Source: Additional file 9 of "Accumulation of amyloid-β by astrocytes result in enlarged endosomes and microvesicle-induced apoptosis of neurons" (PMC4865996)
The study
The authors add amyloid-β (Aβ42) protofibrils, soluble aggregates linked to Alzheimer's disease, to cultures differentiated from embryonic day 14 mouse cortical stem cells. These contain astrocytes, neurons and a few oligodendrocytes, but no microglia. They ask how the cells handle the protofibrils and what this does to them.

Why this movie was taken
It follows living cells in the period after exposure to 0.1 µM protofibrils. Red is HiLyte Fluor 555-labelled Aβ42; the grey image is transmitted light and shows all cells. There is no cell-type marker: in its live recordings the paper recognises astrocytes by a 'sunny side up' egg shape, large nuclei and multi-vesicular cytoplasm, and neurons by oval cell bodies, distinct axons and active migration. Single panel. Recording starts 24 h after protofibril addition, one image every 10 min; the file repeats frames (about 97 distinct). No clock is printed and the end time is not stated. The general protocol washes protofibrils out after 24 h, but the caption does not mention this. Scale bar 10 µm.

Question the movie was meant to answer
Does the appearance of the astrocytes and of the labelled Aβ change over the hours after exposure, and if so how?

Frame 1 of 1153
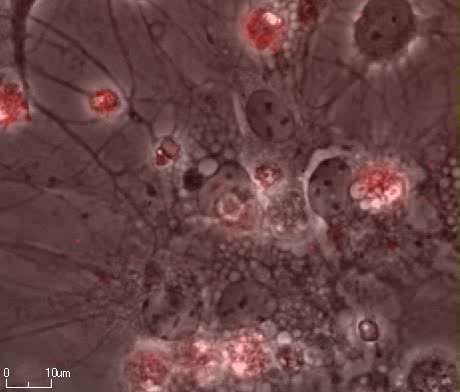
This is a mixed mouse cortical culture in which astrocytes, neurons and a few oligodendrocytes share Aβ42 protofibrils with no microglia to clear them. Astrocytes are the likely scavengers: in other work they engulf debris and protein aggregates, enclose them in vesicles and deliver them to lysosomes for degradation. The experiment asks whether that route copes with protofibrils, or whether the cargo stays and the cells deteriorate.

At 24 h after addition, the labelled Aβ is already strongly concentrated. It sits in rounded, granular clumps up to about 10 µm across, with few small puncta elsewhere, so the cells have probably gathered it, though aggregation in the medium or binding to dead cells could contribute. One large clump lies right beside a big nucleus, which suggests perinuclear storage, but a single transmitted-light view cannot prove it is inside the cell.

The probable astrocytes are spread flat, with large pale nuclei, distinct nucleoli and cytoplasm packed with vesicles. Most of these vesicles carry little visible Aβ, so vesicle-rich cytoplasm alone does not mark an Aβ store. Thin processes cross the flat cells, some probably neuronal. The large nuclei look intact, so these cells appear alive at the start; the rounded, refractile bodies may be dying cells or debris.

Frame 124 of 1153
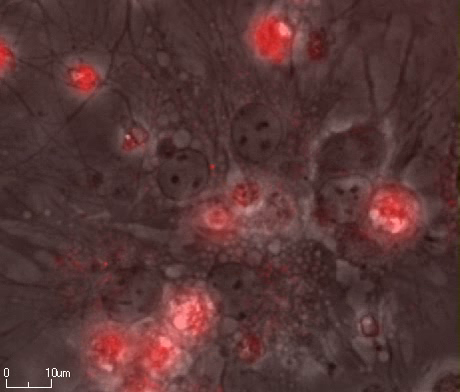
The probable astrocytes keep their Aβ in compact stores over about 1 h (six new images, at the stated 10 min each), with no visible clearance. The clump beside the large nucleus stays next to it and becomes rounder. One clump in the lower group moves more than 10 µm into the space between two large nuclei without breaking up, as expected if a cell carries it, though being pushed from outside would look similar.

The labelled Aβ grows stronger: the large clumps brighten and broaden, and small puncta roughly double in the vesicle-rich cytoplasm, possibly endosomes or lysosomes holding protofibrils. Transmitted light and focus change too, most of all just after the first image, so this does not prove fresh uptake. The ring-shaped Aβ body that overlapped a nucleus separates from it as that nucleus shifts, so it probably lay at another depth.

A dark cell, probably a migrating neuron, elongates and travels almost 30 µm to the clump-bearing cell, carrying little obvious Aβ. A second dark cell at the upper left, with several long processes and so perhaps a better neuron candidate, passes an Aβ clump and leaves the field. The large nuclei remain intact, with no clear new death.

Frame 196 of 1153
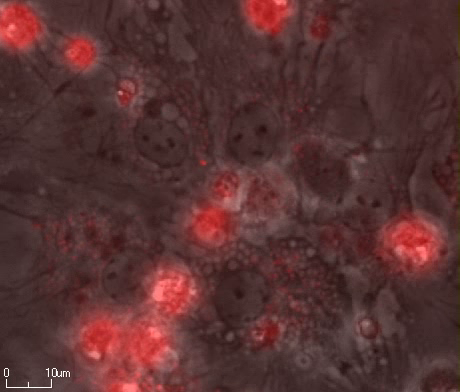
The culture keeps its Aβ in stores over about another half hour, even as the cells carrying them move, so retention rather than clearance still fits best. In the lower group, one clump stays beside the left-hand large nucleus as both shift, while the nucleus on its other side is left about 5 µm further away. This shared movement favours storage in the first cell, though a clump stuck to its surface would move similarly. The clump on the far side of the culture also shifts about 8 µm and remains near its nucleus, so these stores appear mobile rather than fixed. A large store also moves into view at the upper left.

The central store changes most: from a hazy body it becomes a compact, bright ball, its signal rising by about half. Aβ may be gathering there, though a focus change that sharpens the clump would look similar. The bright stores now reach the top of the display range, so later gains or small losses inside them would not show. The small Aβ puncta persist among the crowded vesicles, consistent with an endosomal or lysosomal pool that is not emptying.

The dark, probable neuron moves on about 6 µm, leaving the clump-bearing cell for the central group without visibly taking the clump. The large nuclei remain intact, with no clear new death.

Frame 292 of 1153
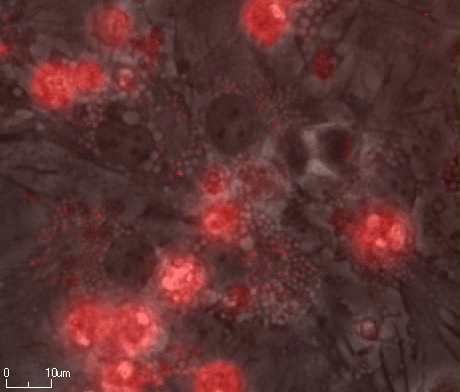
The culture stays active enough to attempt cell division. Over about 40 minutes the dark cell beside the central group rounds up, becomes a broad oval with a bright rim, then resolves in the last 10-minute step into two dark bodies of similar size separated by a bright cleft. This is probably cytokinesis, though no chromosomes are visible and two overlapping cells parting could look similar. If this is the cell I followed earlier as a probable neuron, it is more likely a glial or progenitor cell, since neurons do not divide. Only faint Aβ lies at the edge of one body.

The Aβ stores persist and gather: two clumps at the upper left come into contact, and the large right-hand clump moves about 7 µm toward the centre, nearly all of it in one step. Two further clumps arrive from outside the field, so part of the growing Aβ in view is carried in rather than newly taken up. The vesicle-rich cell moves with its puncta and small Aβ store. Its nucleus also nears the disputed lower clump again, weakening my assignment of that clump to the left-hand cell.

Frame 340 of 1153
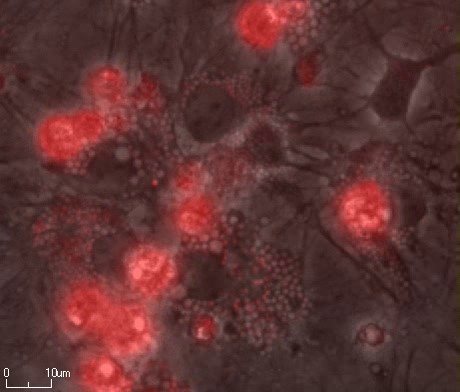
The two dark bodies separate quickly, so division or parting of overlapping cells both remain possible. Over about 20 minutes, one stays beside the central large nucleus while the other, first joined to it by a narrow dark strand, moves until they are about 30 µm apart and spreads into a branched shape. The strand could be an intercellular bridge or a migrating cell's trailing process. The branched shape and quick movement resemble a neuron or progenitor, so I now hold my cytokinesis reading more loosely.

The cells keep their Aβ compact while moving it. Three upper-left clumps travel about 11 µm together, bringing the touching pair against a large nucleus, probably perinuclear gathering. The right-hand clump moves outward, then returns about 14 µm in the last 10-minute step, within a vesicle-rich body beside a nucleus, which favours carriage by a cell. One lower clump leaves the field, which is not clearance. The vesicles still hold small Aβ puncta, and no cell clearly dies.

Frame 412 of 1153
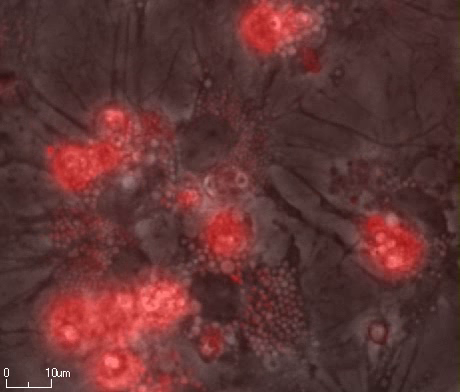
The cells still move and pack their Aβ rather than clear it over about half an hour. In the lower group, the coarse granular clump moves about 7 µm and closes against the larger Aβ mass, so the two now look continuous. Stores may be coalescing, though overlap at different depths is possible. The clump slides away from the left-hand nucleus while staying beside the right-hand one, further weakening my assignment to the left-hand cell.

The right-hand clump first drifts, then moves about 17 µm in the last 10-minute step. Its neighbouring nucleus moves much less, so the store is probably being repositioned around the nucleus, although movement of another, overlapping cell is possible.

The vesicle-rich cell draws its vesicles into a tighter field still dotted with Aβ. Below the central nucleus, a faintly labelled body develops bright-rimmed rings, perhaps swelling vacuoles or engulfed debris. The branched cell migrates out of view, and its former partner becomes indistinct beside the central nucleus, leaving the division question open. No cell clearly dies.

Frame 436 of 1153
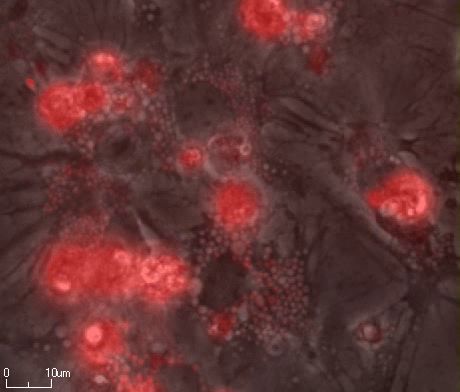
The cells move their Aβ stores without visibly breaking them down. In a single 10-minute step the upper-left group shifts about 13 µm, the right-hand store about 11 µm and the long lower mass about 9 µm, while the vesicle-rich cell and its nucleus move only 3 to 4 µm. These unequal shifts argue against stage drift alone and favour carriage by separate cells. This is the largest change between any two images so far, so a longer gap may be hidden here and I would not calculate speeds.

Gathering does not yet mean fusion. The upper-left pair now shows two distinct lobes, and the coarse granular clump keeps its texture against the smoother lower mass. A smooth Aβ lobe bulges from the edge of the right-hand store.

The pale angular cell beside the left-hand nuclei disappears from its place, leaving a thin pointed process nearby; it probably migrated or flattened, since no fragments appear. The faintly labelled body below the central nucleus becomes one rounded, bright-rimmed body, consistent with a large vacuole or engulfed cell. Aβ puncta persist among the vesicles, and the recognisable large nuclei remain intact.

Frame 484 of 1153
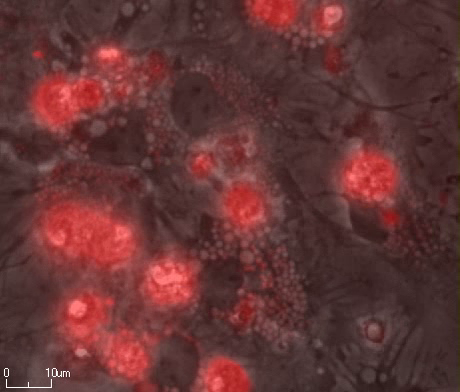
The cells separate stores that had seemed to merge, so close packing here was contact or overlap, not lasting fusion. Over about 20 minutes the long lower mass moves up to about 9 µm while the coarse granular clump shifts only a few micrometres beside its nucleus. They stay in contact at first, then part with a clear gap in the last 10-minute step, each keeping its own texture. This corrects my suggestion that they might be coalescing, and probably means that separate cells or compartments hold them. The pair at the top of the culture also parts.

The right-hand store becomes a round, granular ball and moves about 9 µm. A small, smooth Aβ spot appears below it and shifts toward the vesicle field near its nucleus. It is probably the smooth lobe that bulged from the store's edge, now budded off or turned into view, though a deposit previously hidden beneath the store is possible.

The faintly labelled body below the central nucleus loses its single round outline, so a stable vacuole is less likely. Aβ puncta persist among the vesicles, and the large nuclei remain intact.

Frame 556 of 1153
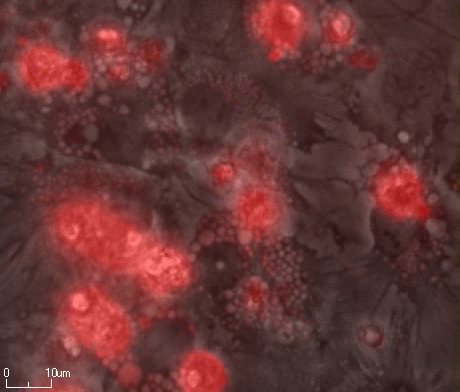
The cells crowd their Aβ stores together again over about half an hour, with no visible clearance. The long lower mass and coarse granular clump close their gap and overlap, having parted before, yet the clump keeps its coarse texture. Repeated contact and separation fits stores carried by neighbouring cells better than lasting fusion. Below them, the bright-cored body and its granular neighbour form one continuous mass early on and stay together, perhaps the better candidate for coalescence.

The right-hand store moves about 8 µm and joins the small Aβ spot beneath it, while the ring-shaped debris nearby barely shifts, so stage drift is unlikely. The upper-left stores move about 8 µm away from their large nucleus, weakening my perinuclear-gathering suggestion.

Midway, a pale sheet with a scalloped edge appears beside the right-hand store, then becomes jagged, probably a lamella extending and partly retracting. Some vesicles around the lower central nucleus look larger, possibly through swelling or fusion, though focus also changes. No cell clearly dies.

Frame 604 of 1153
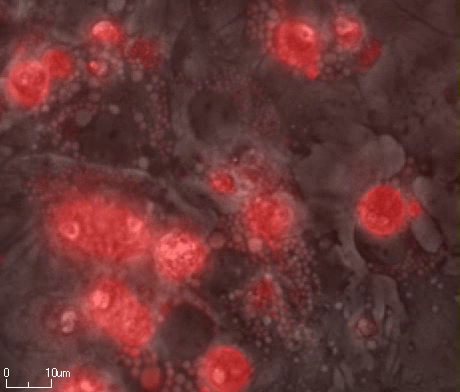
The cells keep repacking their Aβ over about 20 minutes without visibly emptying any store. The right-hand store changes most: in the last 10-minute step it goes from an irregular granular body to a smooth, nearly round ball, and its small companion spot reappears as a separate lobe. The reunion I described earlier was therefore probably temporary contact. Tension from surrounding membrane could round the store, though rotation or focus might also smooth its texture.

Beside it, pale rounded bodies free of Aβ appear and enlarge into lobes. They could be membrane blebs from a stressed cell, swollen vacuoles or rounded lamellae; blebbing alone does not show death.

The coarse granular clump again rounds up and pulls back from the long mass. The bright-cored store, the large nucleus beside it and the lowest clump shift together about 5 µm while the long mass barely moves, so one cell may carry them. Aβ puncta still fill the vesicle fields, and the recognisable large nuclei persist.

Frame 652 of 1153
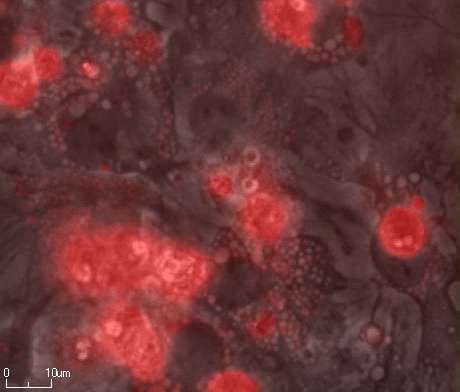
The cells go on repositioning their Aβ without visibly emptying it, and neighbours pull in different directions. Over about 20 minutes the lower group shifts 4 to 7 µm one way while the upper-right stores move about 5 µm the opposite way and the central store stays nearly still, so stage drift cannot explain this. The long mass and the coarse granular clump overlap again, each still distinct in texture.

The right-hand store stays smooth and round and travels about 6 µm with its adjoining nucleus, the best support yet for storage within that cell. Its companion spot swings partly around it, suggesting a separate compartment. The pale lobes largely shrink or flatten, so reversible lamellae or blebs now fit better than a progressively dying cell.

The vesicle-rich cell gathers part of its vesicles into a dense, sharply bounded field, with Aβ puncta still among them. Two bright rings become clear above the central store, perhaps swollen vacuoles, though focus may contribute. The recognisable large nuclei remain intact.

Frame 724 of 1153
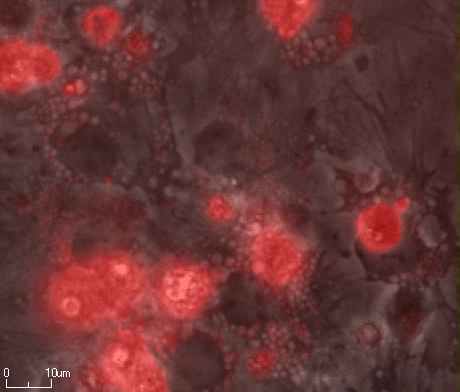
The cells again pull apart stores that had been touching, without visibly emptying either. Over about half an hour the coarse granular clump rounds up beside the long mass, then a clear gap opens in the last 10-minute step. Both keep their texture, which further supports separate cells or compartments. The ring-shaped body that already marked one end of the long mass sharpens and travels with it, perhaps an enclosed vacuole or engulfed debris. A dark, probable nucleus is uncovered as the mass moves away.

The central store moves about 10 µm into the vesicle-rich area. The dense field I described there loses its sharp edge and spreads, so that gathering was temporary. The two bright rings vanish midway; a pale spot remains where one had been, so movement or defocus explains this better than collapse.

The right-hand store shifts about 5 µm with its nucleus, strengthening its assignment to that cell. Pale lobes reappear around it, so its membrane probably remains active. Nearby, within a pale fold beside the small ring-shaped body, a dark cell with faint Aβ becomes visible, perhaps having migrated in. No cell clearly dies.

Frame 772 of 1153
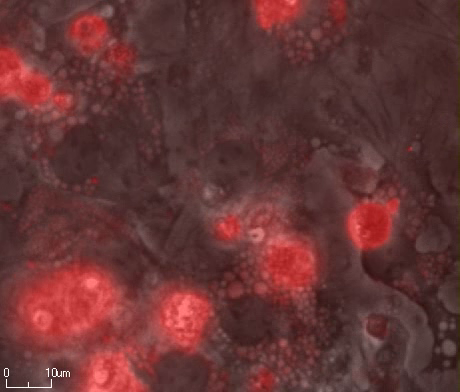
The cells carrying the lower stores keep drawing apart, and each store stays compact with no visible loss of Aβ. Over about 20 minutes the long mass moves about 7 µm away from the coarse granular clump, which shifts 5 to 6 µm in a different direction, so their narrow gap widens several-fold. The ring-shaped body and bright spot ride with the mass, so they are probably part of it. The dark shape uncovered beside it is no longer recognisable, making my nucleus reading doubtful.

Beside the right-hand store, the pale fold already lying around a small Aβ-containing body is redrawn in one 10-minute step as a broad, curved sheet along the edge of the store-bearing cell. It is probably a lamella or thick process of a spreading cell, perhaps engulfing that body, though simple overlap is possible.

One of the bright rings above the central store is clear again, so it had probably gone out of focus rather than collapsed. Several larger, faintly labelled vesicles, the biggest about 3 to 4 µm, become clear between the central store and its nucleus, consistent with swelling or fusion of endosomes or lysosomes, or with a focus shift. The recognisable large nuclei remain intact.

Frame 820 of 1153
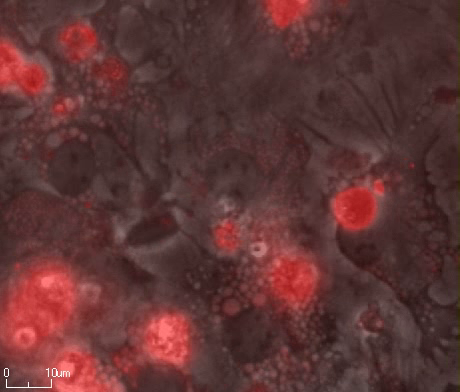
The cells keep turning and moving their Aβ stores as units, and no store visibly empties over about 20 minutes. The long mass rotates by roughly 35° as it moves away from the coarse granular clump, yet its bright spot and ring-shaped body stay about 13 µm apart. That fixed spacing strengthens the case for one coherent body, probably turned by the cell holding it. The right-hand store and its companion spot shift together about 5 µm, so they remain linked even if they are separate compartments.

Between the vesicle-rich cell and the central group, a dark area forms first, then a bright-edged spindle about 11 µm long resolves in the last 10-minute step, with a faint Aβ spot. It is probably a neuron or progenitor migrating in, though a focus shift could have revealed it.

The curved sheet becomes more diffuse, and the small body beside it turns irregular and granular, which does not establish engulfment. The recognisable large nuclei remain intact.

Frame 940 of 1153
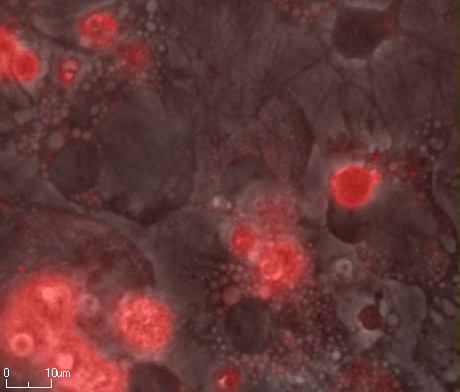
The cells crowd their Aβ stores together again over about 50 minutes, without visibly breaking them down. The small granular store beside the central one closes in from about 18 to 9 µm, and the two nearly touch. The right-hand companion spot comes to rest against its round store. In the lower group the coarse granular clump swings back about 6 µm toward the long mass, which now overlaps the bright-cored store below. The top store leaves the field, which is not clearance.

The dark spindle cell becomes triangular, then oval, and squeezes up beside the central nucleus. In the next image a similar dark cell lies about 30 µm beyond, and one step later it is another 20 µm on, near the top of the field. If this is one migrating neuron, it moves well over 100 µm/h at 10 min per image, against about 30 µm/h for interneurons migrating in culture (PMC4086047). Two cells, or longer gaps between images than stated, are therefore possible. A smooth, flat sheet beside the vesicle-rich cell's nucleus becomes clear where it had been, probably spreading astrocyte cytoplasm.

Around the long mass a curved cell margin emerges, reaching the granular clump. One large cell could therefore hold both, weakening my separate-cells reading, though overlap remains possible. The recognisable large nuclei remain intact.

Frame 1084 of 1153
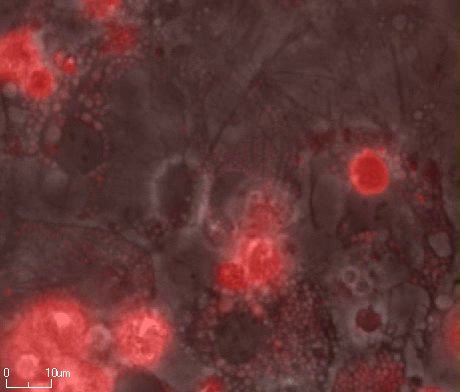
The dark cell now migrates much as a neuron does, while the probable astrocytes hold on to their Aβ over about 1 h. It first hovers at the top of the culture, then sends a long process toward the central group, and its body follows for roughly 55 µm over four images (40 minutes if each is 10 min), leaving a thin trailing process. It stops beside the central nucleus with little obvious Aβ. The pace again looks fast for a neuron, so a migrating progenitor, or longer image intervals, remain possible.

The right-hand store gradually takes in its companion: the spot changes from a separate bud to a broad shoulder and then a low bump on the store's outline. This is the best candidate yet for real fusion, although the bud could have turned out of view. The small granular store touches the central one in the first step and swings partly around it, but stays distinct: lasting contact, not proven fusion. The coarse granular clump gains a bright, smooth wedge late on, perhaps an enclosed vacuole or a denser region turned into view.

Around the lower central nucleus, Aβ-dotted vesicles look more tightly packed, consistent with a persistent endosomal or lysosomal pool, although focus may contribute. A further store enters from outside the field. No store visibly empties, and no cell clearly dies.

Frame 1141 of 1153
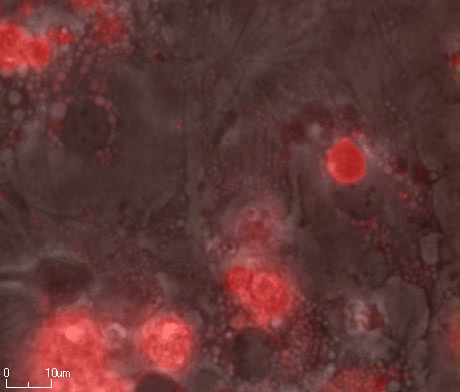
The dark cell migrates as a neuron would, while the probable astrocytes keep hold of their Aβ. Over about 20 minutes it narrows beside the central nucleus and extends a process toward the lower-left stores. Its body then appears near them, about 27 µm away, with a process still pointing ahead. Leading process first and cell body second is typical of migrating neurons, though covering this in one 10-minute step would be very fast, so a longer image interval could exaggerate its speed. It takes no obvious Aβ.

The central store shifts about 6 µm, drawing clear of the faintly labelled body above. Its small neighbour swings around it but stays distinct, further favouring contact over fusion. The right-hand store moves about 5 µm and becomes teardrop-shaped beside its nucleus; the tip is probably the remains of the companion spot, though cell tension could also draw it out. Below it, the ring-shaped debris and a small Aβ body come together, perhaps gathered by one cell.

By about 8 h of recording at the stated interval, the cells have repeatedly rearranged their Aβ without visibly clearing it. The recognisable large nuclei remain intact.

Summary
In this mixed culture without microglia, the probable astrocytes behave as scavengers that gather Aβ but do not visibly finish clearing it. The file holds 49 distinct images, so at the stated 10 min it runs about 8 h, roughly 24–32 h after protofibril addition; some cells then move implausibly fast, so the true interval may be longer. At the start the Aβ sits in granular clumps, some beside large nuclei. Over the first 2.5 h (to frame 340) the stores brighten and broaden, a hazy central body becomes a compact ball, and Aβ puncta multiply among the crowded vesicles, probably endosomes or lysosomes. Focus also changes and stores arrive from outside, so this does not prove new uptake. Cells carry the stores about, often in different directions. The long lower mass and the coarse granular clump touch, part near 3.5 h, overlap near 4 h, and part again by about 5.2 h. The right-hand store becomes a smooth ball near 4.3 h and travels with its adjoining nucleus. Dark, neuron-like cells migrate past with little obvious Aβ. At the end the stores persist, recognisable large nuclei remain, and no cell clearly dies.

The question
The movie answers it partly. The Aβ-labelled area grows about fourfold between the second image and frame 603, then falls by roughly a third, partly because stores enter and leave the field. Irregular clumps (frame 1) become fuller stores with Aβ-dotted vesicles (frame 340), which crowd and separate (frames 484, 556, 724). None visibly empties, which favours retention, as the same kind of culture shows in related work (PMC5875007). However, the stores reach the top of the display range by about frame 196, so partial gain or loss inside them would not show. The probable astrocytes stay alive and motile. Some vesicles enlarge to about 3–4 µm and carry more label (frames 556, 772), suggesting swelling or fusion, but frame 1 is already vesicle-rich and focus drifts. Without untreated cells, markers or depth, the movie cannot attribute these changes to Aβ or prove internal storage. Persistent dye also cannot prove intact peptide.

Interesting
The right-hand store loses its coarse granules gradually, most abruptly in one step near 4.3 h, and narrows from about 12 to 10 µm while the coarse clump and central store stay near 12 µm. Its cargo may have been compacted or partly degraded, or its compartment placed under tension. I am fairly sure of the shape change, unsure of the cause. Confocal stacks with LAMP1 and membrane markers, then correlative electron microscopy, would test it.

Large stores touch repeatedly yet keep their textures, whereas the right-hand store appears to absorb its small companion after frame 987. Separate cells, or compartments that only sometimes fuse, could explain both. I am fairly confident of the separations, less of the merger, and not of which cells own the stores. Sparse membrane labelling, and two-colour Aβ given to separate cultures that are then mixed, would reveal fusion or transfer.

The dark cell passes heavily loaded neighbours in the last 1–2 h without taking obvious Aβ. Neurons or progenitors may ingest little, or astrocytes may sequester it first. I am moderately sure of the low load, less of the identity. Neuronal and progenitor reporters, with measured uptake with and without astrocytes, would test this.

